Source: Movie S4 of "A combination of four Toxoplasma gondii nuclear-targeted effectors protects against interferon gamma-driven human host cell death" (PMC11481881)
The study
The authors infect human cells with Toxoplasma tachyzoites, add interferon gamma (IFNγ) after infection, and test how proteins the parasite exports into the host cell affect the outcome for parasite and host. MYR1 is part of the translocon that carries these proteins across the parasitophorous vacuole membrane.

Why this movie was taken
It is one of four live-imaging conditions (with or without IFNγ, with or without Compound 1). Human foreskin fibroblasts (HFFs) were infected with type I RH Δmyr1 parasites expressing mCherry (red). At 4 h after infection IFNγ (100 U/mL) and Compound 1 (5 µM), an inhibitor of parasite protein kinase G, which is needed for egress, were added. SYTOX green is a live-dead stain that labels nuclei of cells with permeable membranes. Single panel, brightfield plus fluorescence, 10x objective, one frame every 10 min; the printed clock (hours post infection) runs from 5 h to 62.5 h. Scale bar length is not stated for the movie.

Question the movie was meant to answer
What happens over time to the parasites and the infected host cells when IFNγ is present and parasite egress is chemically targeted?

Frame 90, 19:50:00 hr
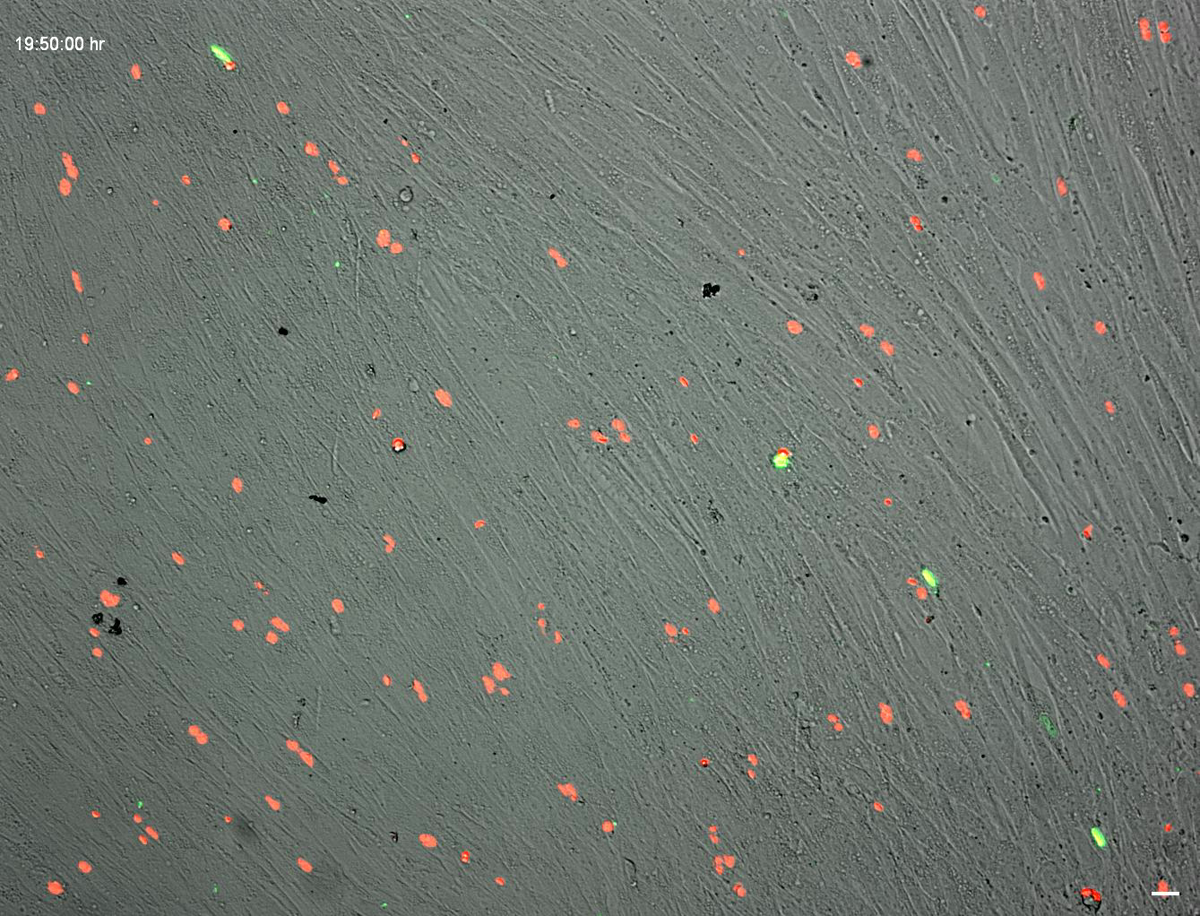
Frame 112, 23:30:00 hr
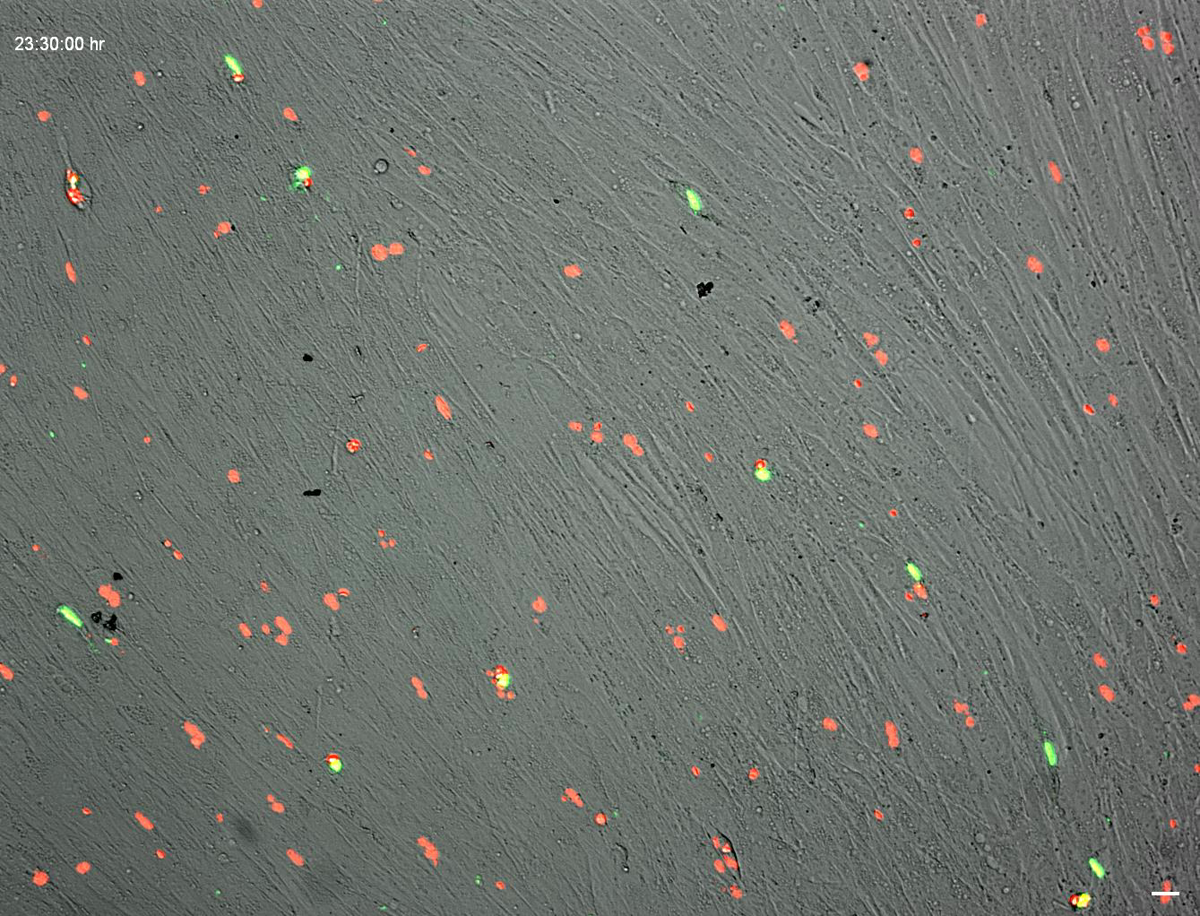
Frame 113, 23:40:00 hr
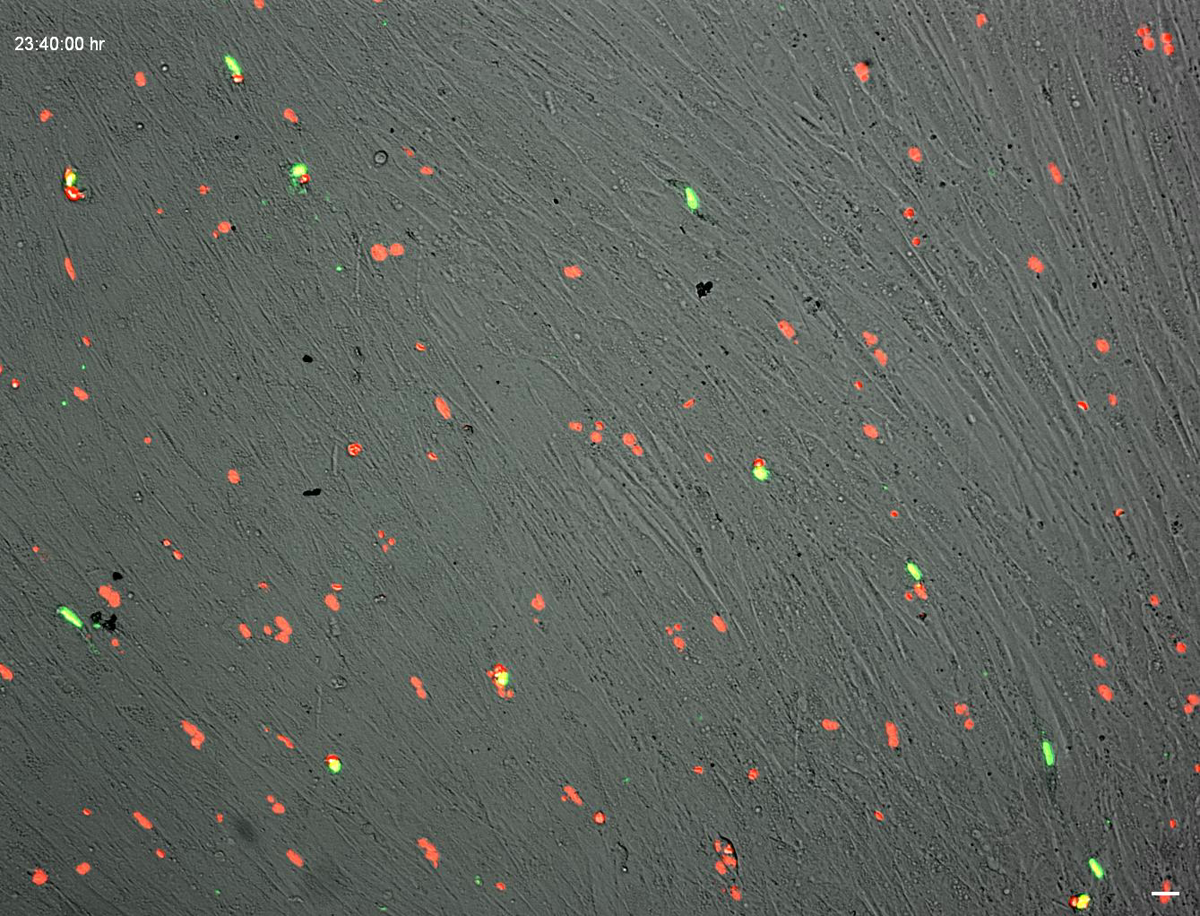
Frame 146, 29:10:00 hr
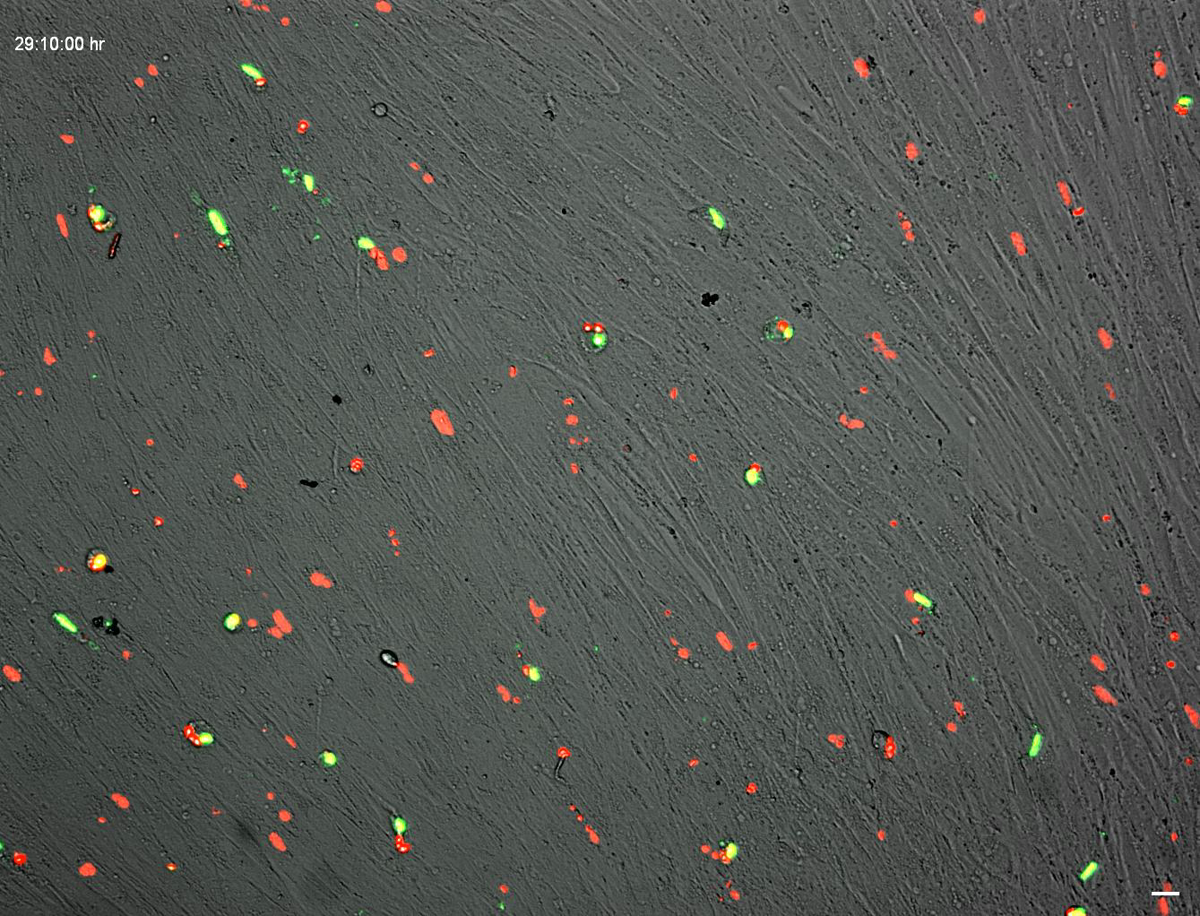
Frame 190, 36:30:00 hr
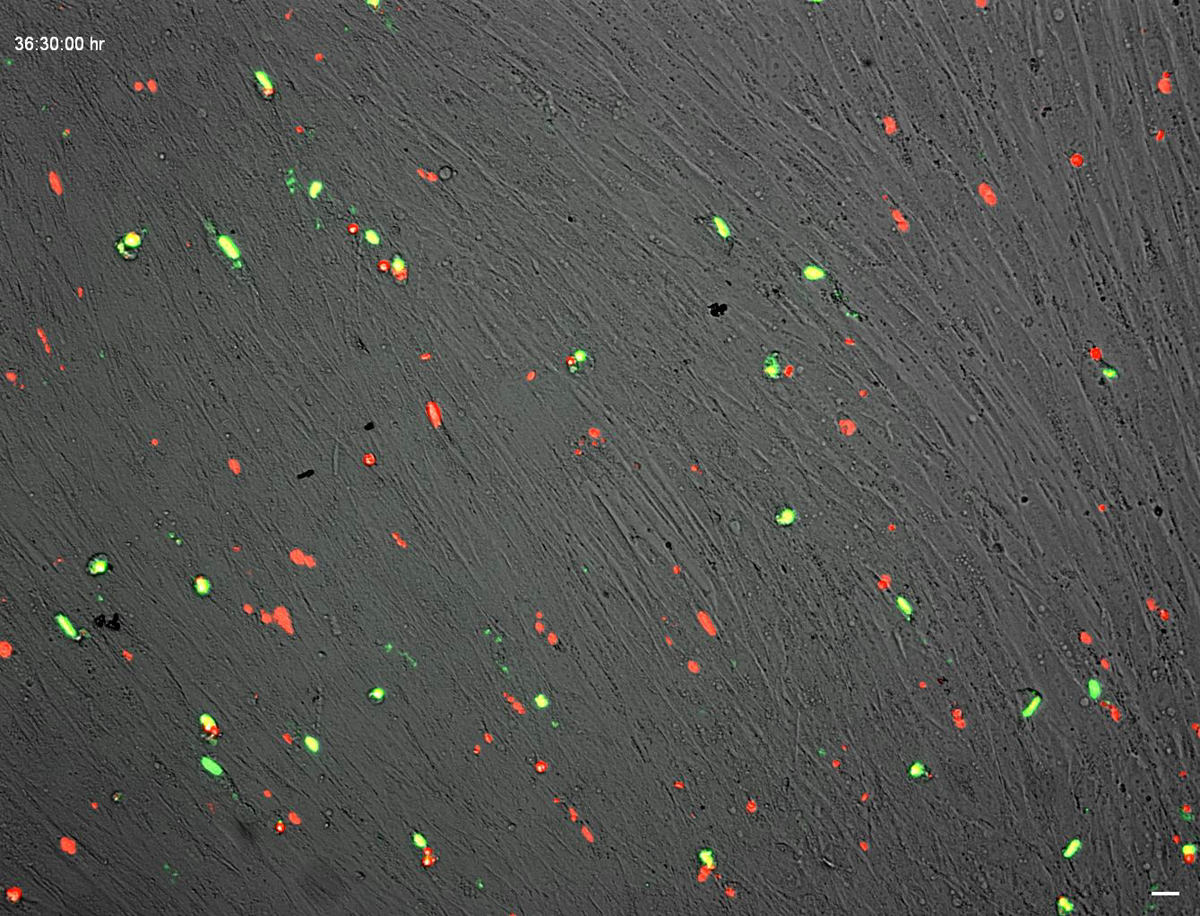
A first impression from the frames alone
Parasites beside the first dead host outlast it by about a day, change shape, then are lost when a second nucleus at the same spot leaks. Seen: the first host nucleus stains from 13:00 to 13:40 (frames 49-53). The mCherry bodies beside it stay bright, are broader or elongated in samples from about 24:40 to 34:30, and sit just above the dead nucleus at 36:30. A new SYTOX-positive elongated nucleus then appears almost exactly there by 37:50 (notes: leak at 37:20, mCherry gone by 37:40), with the old nucleus still below. Inference: the cluster either lay in an overlapping neighbour from the start, so the first death was a bystander or its own parasites were gone, or it passed to a neighbour after host lysis by uptake or by limited invasion despite Compound 1. Either reading weakens the earlier use of this cluster as evidence that parasites simply stay in a dead host, and transfer would be egress-independent survival.

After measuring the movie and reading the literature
Two infected neighbours probably die a day apart
At one spot in one movie, parasites beside the first dead cell most likely sat in a live overlapping neighbour from the start: the dying cell appears to have lost a small vacuole of its own, and 24 hours later one of the two neighbouring vacuoles vanished as a second nucleus leaked while the other slid away.

The test that would settle which cell held the parasites, a membrane marker with z-sections, cannot be run on this 10x movie. What follows is one site and two host deaths.

Nucleus 1 begins to stain at 13:00 (frame 49). Nucleus 2 stains at 37:20 (frame 195), and the red vacuole beside it is gone at 37:40. Those events are real.

The missed evidence lies just before the first death. Right of the cluster, across a visible cell edge, sits a small separate vacuole. At 12:50 it falls from 28 px to zero in one frame; ten minutes later the collapsing host appears, its outline running toward the lost vacuole and leaving the cluster outside. The cluster does not change: 162, 160, 164 px at frames 47-49. So host 1 most likely lost its own parasites and the cluster lay in a neighbour already.

The cluster is two vacuoles. One enlarges from about 104 to about 170 px, elongates and shifts around the dead nucleus, then loses its mCherry within 20 minutes of nucleus 2 staining. The other walks away and stays red, so 'the cluster is lost' is half right.

I then counted other events in the movie. Red beside a dead nucleus at least halved within 12 h at 24 of 28 nuclei; this site kept all of it, as did two others. That favours a live host without proving one. Abrupt loss away from a new leak occurs at about 0.001 per vacuole per frame, so the timed loss is unlikely to be chance. Against me, 26 of 30 vacuoles near a newly stained nucleus do not vanish within 30 minutes, and the median vacuole elsewhere does not grow. I therefore put the neighbour reading at 0.85, and membership of the large vacuole in host 2 at 0.75.

Transfer has no positive evidence: nothing disperses at the first leak. Causes of death, the mechanism of mCherry loss and any link between the deaths are untested.

The pattern is rare: 1 of 13 close nucleus pairs here, 0 of 3 with Compound 1 alone; S1 and S2 are too crowded.

The paper plots gradual death of about 60% of infected HFFs in this condition (Figs 1G, S7C) and shows adjacent infected cells dying minutes apart (Fig. 1E); Figs S3-S5 show similar deaths in three other lines. This site fits that spread. Its use is a caution: here, a red vacuole beside a SYTOX nucleus probably did not belong to that cell, so this cluster should not be cited as parasites persisting in a dead host.

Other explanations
(a) Parasites persisting in dead host 1, with host 2 dying above them: about 0.08. For: 3 of 28 dead nuclei keep their nearby red for 12 h; red usually persists at the leak (26 of 30). Against: host-1 outline excludes the cluster; enlargement and repositioning; loss timed to nucleus 2.

(b) Transfer after lysis by uptake or limited invasion: about 0.03. Against: no dispersal or area change at the first leak; cluster already outside host 1; Compound 1 blocks PKG, needed for egress. Not excluded: no membrane marker.

(c) One binucleate host leaking a day apart: about 0.03. Against: host 1 collapses at 13:00 while nucleus 2 excludes dye for 24 h (inference that lysis would stain both).

(d) Stained nucleus drifting in: <0.01; it brightens in place, 0 to 260 px in two frames.

(e) Green covering red: rejected; the vacuole lies beside nucleus 2, and red excess at its own position reaches 0 with a faint green remnant left.

(f) Coincidence (large vacuole cleared in a third cell just as host 2 leaked): low, about 0.3-0.5% per 3-5 frames by hazard, but the small vacuole's survival shows more than one cell may be present.

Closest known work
Nearest: PMC11481881 (source; opened). Same: infected HFFs die at scattered times with IFNγ despite Compound 1. Left as new: only the single-site detail that a vacuole beside a dead cell outlived it by a day and vanished with a second nucleus.

PMC10128063 (opened, passages). Same: IFNγ-dependent early egress and death in HFFs with GRA57/66/70/71-type mutants. Differs: Compound 1 inhibited the death; endpoint LDH, no tracking.

PMC10373997 and PMC10732073: search openings only, not opened; related IFNγ restriction in human cells. Searches for transfer or uptake found nothing matching.

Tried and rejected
Cluster as one body: rejected; two vacuoles, one leaves. 

Went against my reading: 26 of 30 bodies near a new SYTOX nucleus persist at 30 min; 3 of 28 dead nuclei keep their nearby red for 12 h; median field vacuole does not grow, so growth is weak proof of a live host; step length does not separate the cluster track from the dead nucleus (1.1 against 1.25 px per frame); small cluster vacuole survives nucleus 2.

Tracking faults: the nearest-red track switched to the departing small vacuole around f150-158, so large-vacuole areas come from the per-blob list. The 40 px zone in a check is not a cell boundary. Automated onset is later than by eye (f53 against f49). 

Four-movie run did not finish (checks failed); rerun on S4 and S3. First motion script crashed. 

Repeat tries: S4 (395,263), neighbour rounds and leaks about 9 h after the first but red persists. S3 (792,535), later green objects are clumped, not a clear nucleus.

